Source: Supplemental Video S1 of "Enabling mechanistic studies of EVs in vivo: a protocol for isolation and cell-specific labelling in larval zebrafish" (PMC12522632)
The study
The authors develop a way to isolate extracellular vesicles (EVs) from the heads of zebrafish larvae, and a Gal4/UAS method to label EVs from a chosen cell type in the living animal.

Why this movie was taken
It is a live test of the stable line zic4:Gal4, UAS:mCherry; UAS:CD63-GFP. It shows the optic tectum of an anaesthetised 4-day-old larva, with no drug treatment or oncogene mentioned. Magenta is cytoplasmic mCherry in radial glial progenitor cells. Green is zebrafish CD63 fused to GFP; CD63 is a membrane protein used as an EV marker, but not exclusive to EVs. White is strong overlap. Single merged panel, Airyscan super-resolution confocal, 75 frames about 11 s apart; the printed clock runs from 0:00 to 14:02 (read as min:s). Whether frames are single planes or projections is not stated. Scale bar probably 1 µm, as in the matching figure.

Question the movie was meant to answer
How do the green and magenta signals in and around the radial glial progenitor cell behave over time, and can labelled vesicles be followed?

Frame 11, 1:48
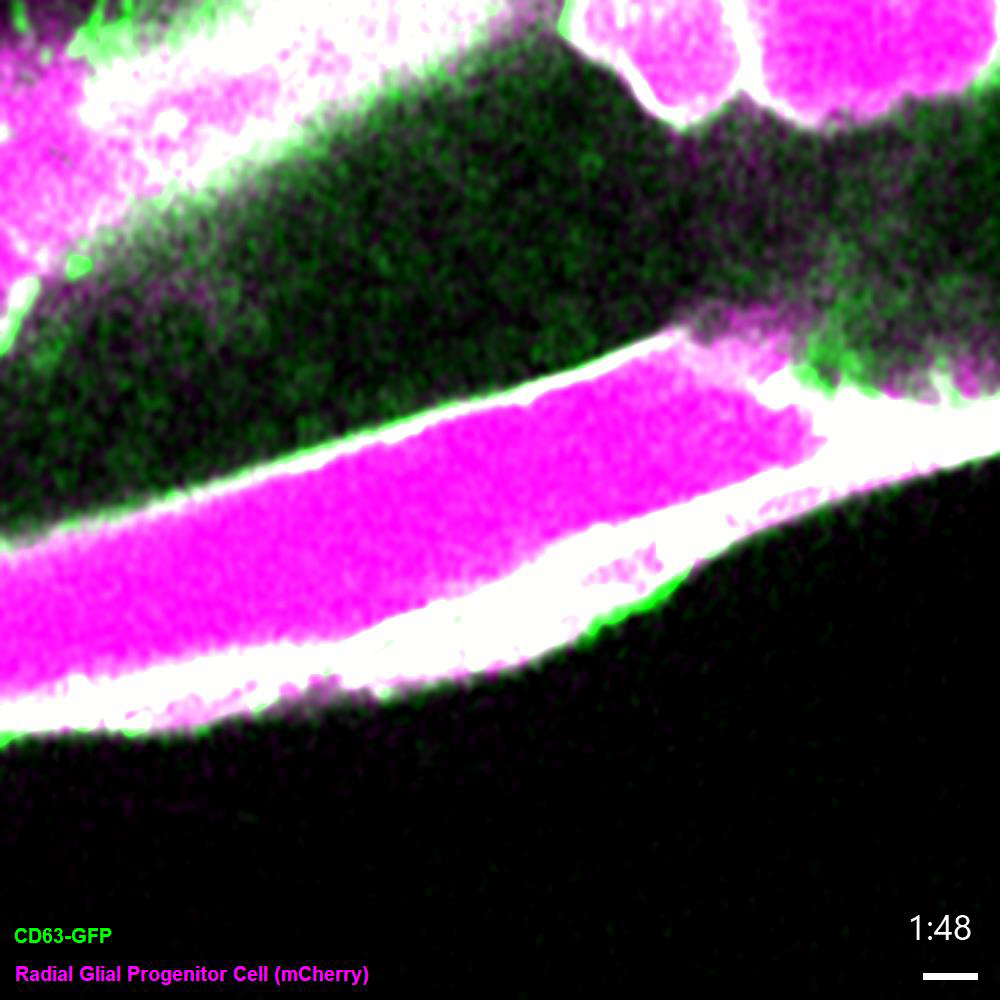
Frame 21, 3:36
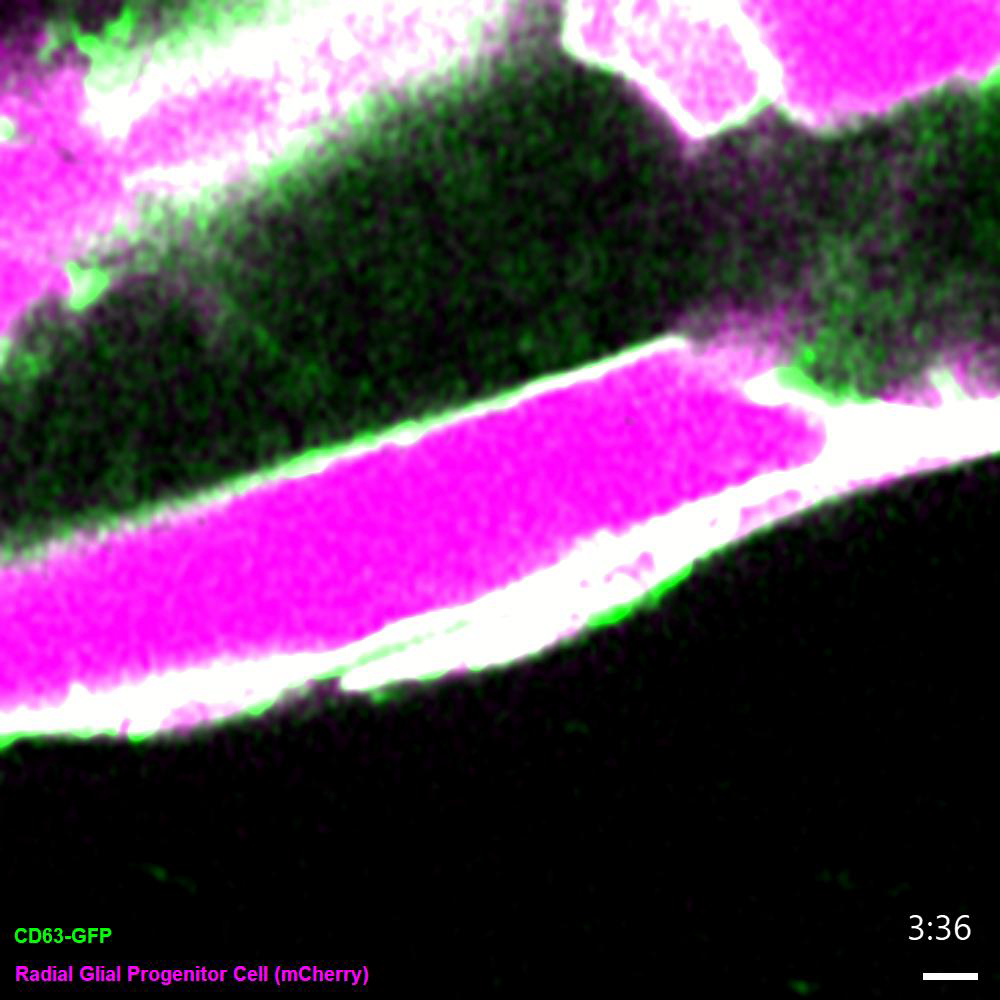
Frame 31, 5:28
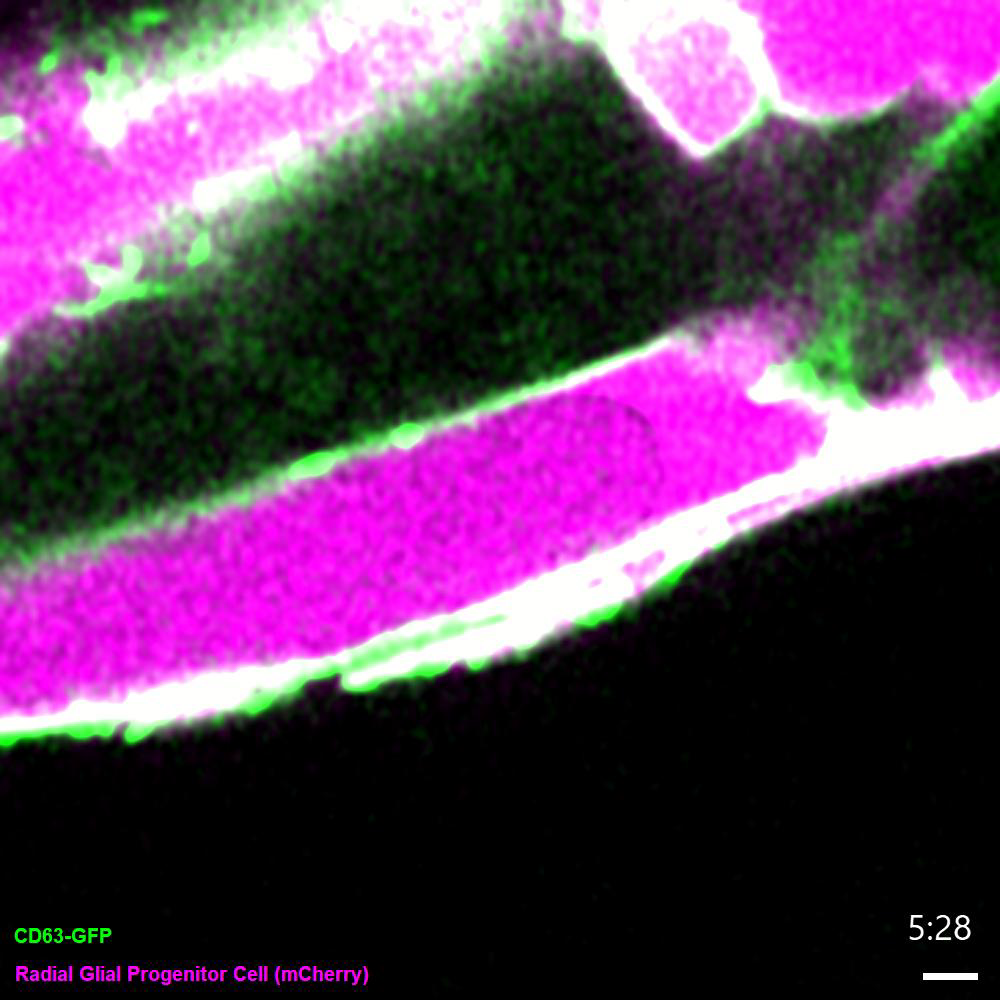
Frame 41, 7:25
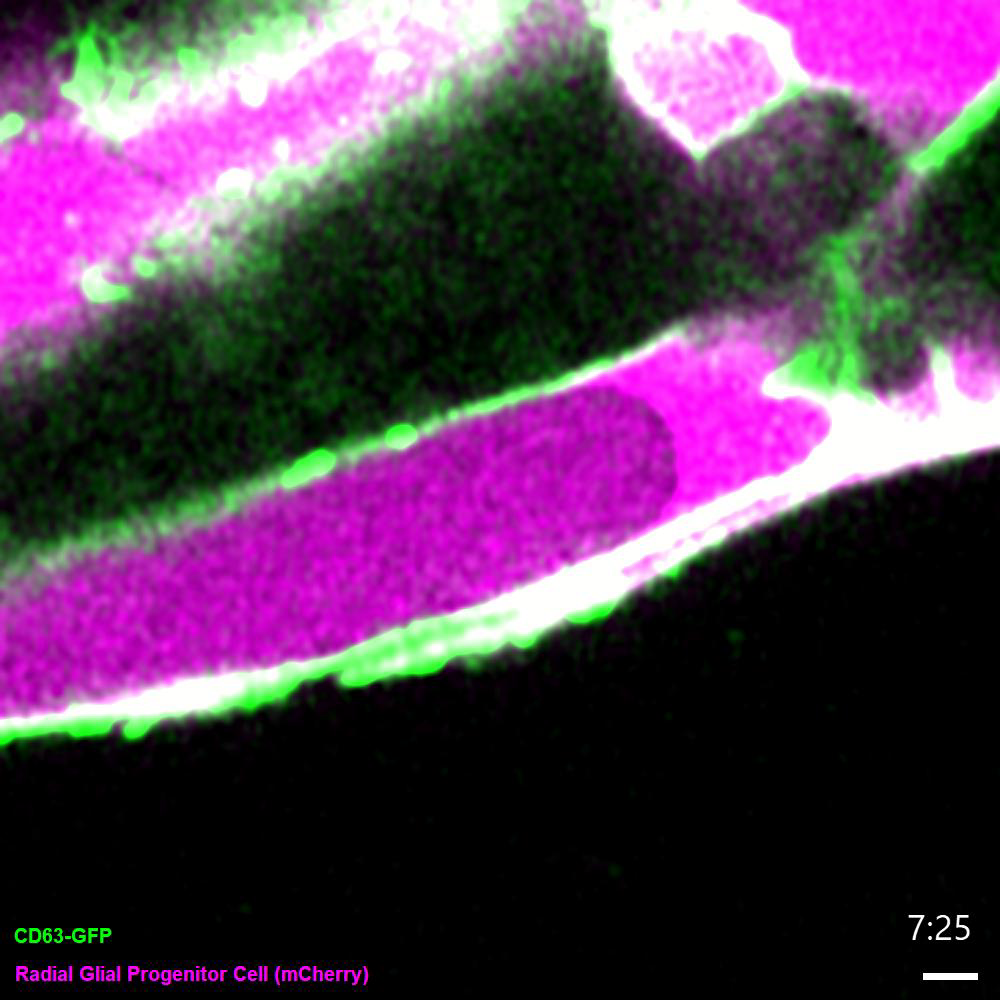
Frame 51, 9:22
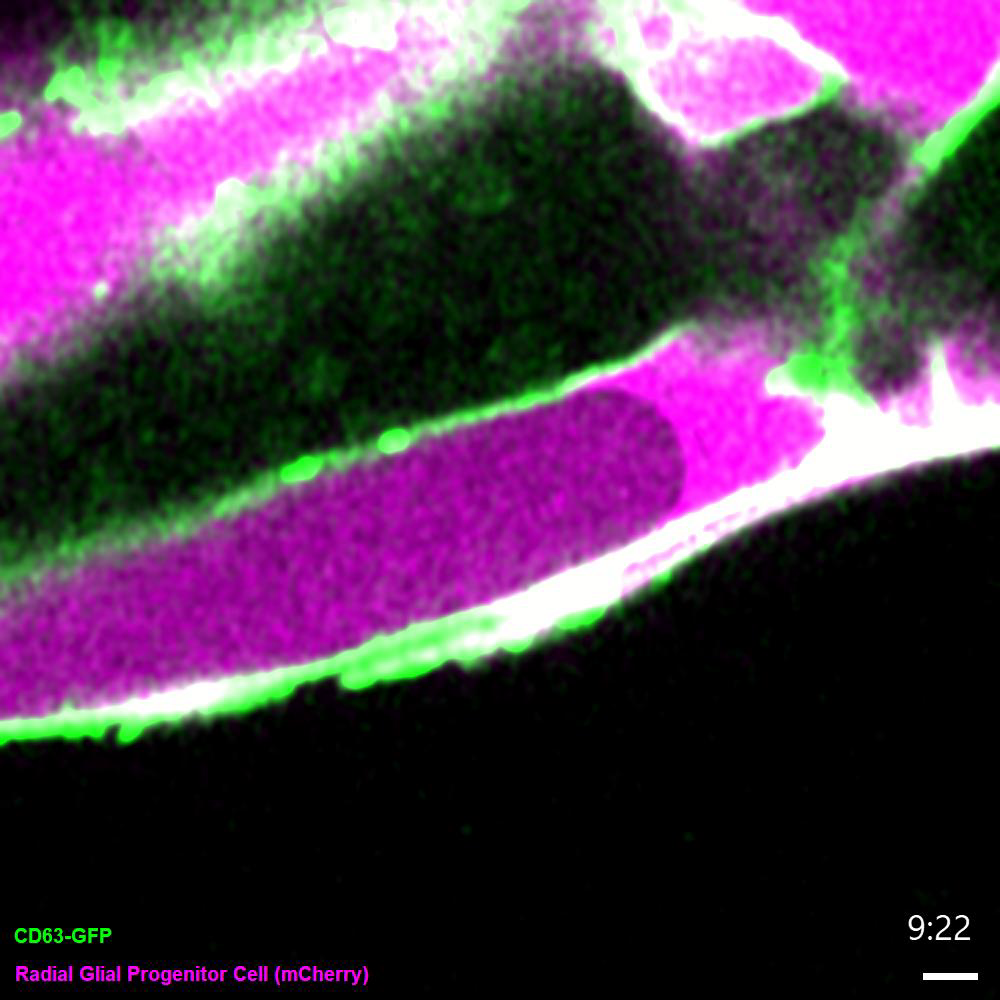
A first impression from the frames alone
CD63 specks with a shared streak slant, suggesting particles carried in one direction. Frames: streaks at 0:43, 3:36, 6:03, 7:02 and 14:02 mostly slant the same way, and the 7:02 particle is comet-like with a brighter head. Matching mCherry specks are few. Inference: with line scanning, motion during acquisition turns a particle into a slanted streak, so the slant holds velocity information. Flow-borne CD63 vesicles would fit, but tilted scan artefacts, shed fragments and autofluorescent debris are possible, and the region is not proved to be ventricle.

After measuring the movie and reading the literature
Glowing specks beside brain wall share one slant
In one zebrafish larva, short-lived green specks in the dark space beside a brain cell tend to be stretched along one shared slant, which fits vesicles drifting one way while the microscope scans line by line, although the cause was not tested and no direction or speed can be read from this movie.

The cause could not be tested: there is no rotated scan, reporter-negative sibling, dye or bead movie, and no second animal. What follows is one larva and 38 bright specks.

The slant is real. Away from the wall haze, 23 of 38 specks lean clearly down to the right, 1 of 38 the other way, and 14 show little lean. Counted by frame, 22 of 28 agree (p=0.004), and the bias appears in each third of the movie and both halves of the field. Noise blobs found by the same code do not lean. The claim has limits. Dimmer specks lean little, in the last third only 9 of 15 are positive by sign, the 0:43 streak is below threshold, and comet tails point either way, 8 against 7.

The specks are transient. Only 1 of 38 has a bright spot nearby in the next frame, no more than by chance, so none can be followed between frames. That fits freely moving particles. When a moving spot is built up line by line, it is sheared; in simulations, diffusion alone leans both ways equally and only added drift leans one way. Net drift during scanning is therefore the best reading, at about 65%. The simulations do not match every shape measure: settings that give the observed spread of lean make spot height too variable, and the expected link between angle and elongation was not significant. A fixed optical smear is less likely, since two fixed puncta never lean that way in 76 measurements, but they lie on a membrane tilted the opposite way and are a weak control.

Direction and speed are unknown. Slant is not travel direction, scan order and row time were not found, and Methods describe Z-stacks, so beaded streaks may be one particle caught in several planes. That the space is ventricle and the particles are EVs is inferred.

The source paper shows these specks in Fig. 9, one visibly slanted, and calls them released EVs. The passages read do not discuss slant or drift. CD63 particles in flowing zebrafish CSF are already known from the central canal, and EV advection in the brain ventricles is predicted by a model. What remains is a new case of a known kind, with one useful caution: a drifting speck beside a cell need not come from that cell. The original scan settings or a rotated scan would decide it.

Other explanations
1. Fixed optical coma or scanner skew (about 12%). For: common axis. Against: tails point both ways (8 v 7); 9 of 38 nearly round; two fixed membrane puncta never exceed +0.2 shear in 76 measurements. That control is weak: only two puncta, near saturation, and measured together with a membrane tilted the opposite way, which by itself pulls their shear negative.
2. Diffusion alone (about 5%). Predicts equal lean both ways; observed 23 v 1 of 38.
3. One particle caught in several planes of a projected Z-stack (about 10%), as beaded streaks in frames 34 and 63 suggest. Still needs directed motion; would change any speed. Methods describe Z-stacks; projection is not stated.
4. True shape: aligned threads or membrane shreds (about 8%). Not excluded if they are themselves carried; anchored threads are unlikely because 1 of 38 persists.
5. Noise or wall haze: rejected for bright specks.
Separate question: EV, shed fragment or autofluorescent debris. No reporter-negative movie, so untested.

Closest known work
Nearest: PMC6989091 (opened, passages): CD63-labelled particles and abundant vesicles in zebrafish central canal CSF, and cilia-driven bidirectional flow of about 4.8 um/s measured with beads at 30 hpf. Same: CD63 particles in flowing CSF. Differs: spinal canal, younger, real tracking. Left as new: only a shared slant consistent with drift, beside tectal radial glia at 4 days, in one larva.
PMC12344991 (opened, passages): model in which EVs (D=2.17 um2/s) in embryonic zebrafish ventricles are carried mainly by advection, peak flow about 27 um/s.
PMC4915066 (opened, passages): directional CSF movement between ventricles, by photoconverted dye.
PMC8384253 (opened, passages): cell-type-labelled EVs tracked in zebrafish circulation and pericardial space.
PMC6053083 (opened, passages): raster-scan images hold motion information (RICS).
PMC12522632 (source, opened): same specks, called EVs; no motion in passages read.
PMC7017332 (abstract only): CSF vesicles gliding along ciliated walls.
No paper reading EV drift from scan shear in the larval tectum was found in these searches.

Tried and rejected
A first detector that included haze under the glial wall gave a false axis near -17 to -19 deg, and its next-frame links (188 v 121 shuffled) followed the haze. Proper linking of the 38 far specks: 1 link under 60 px v 0.97 shuffled, so no speck can be tracked between frames. Two fixed-punctum measurements failed from saturation or membrane merging; a check replaced them and is still imperfect. Rightward green-magenta offset in a few double specks (0.8-13 px) is not used, because tissue registration was inconsistent. Shear does not rise with brightness within the 38 (rho 0.10, p=0.57). Specks per frame are not clustered (variance/mean 1.09): no release bursts.

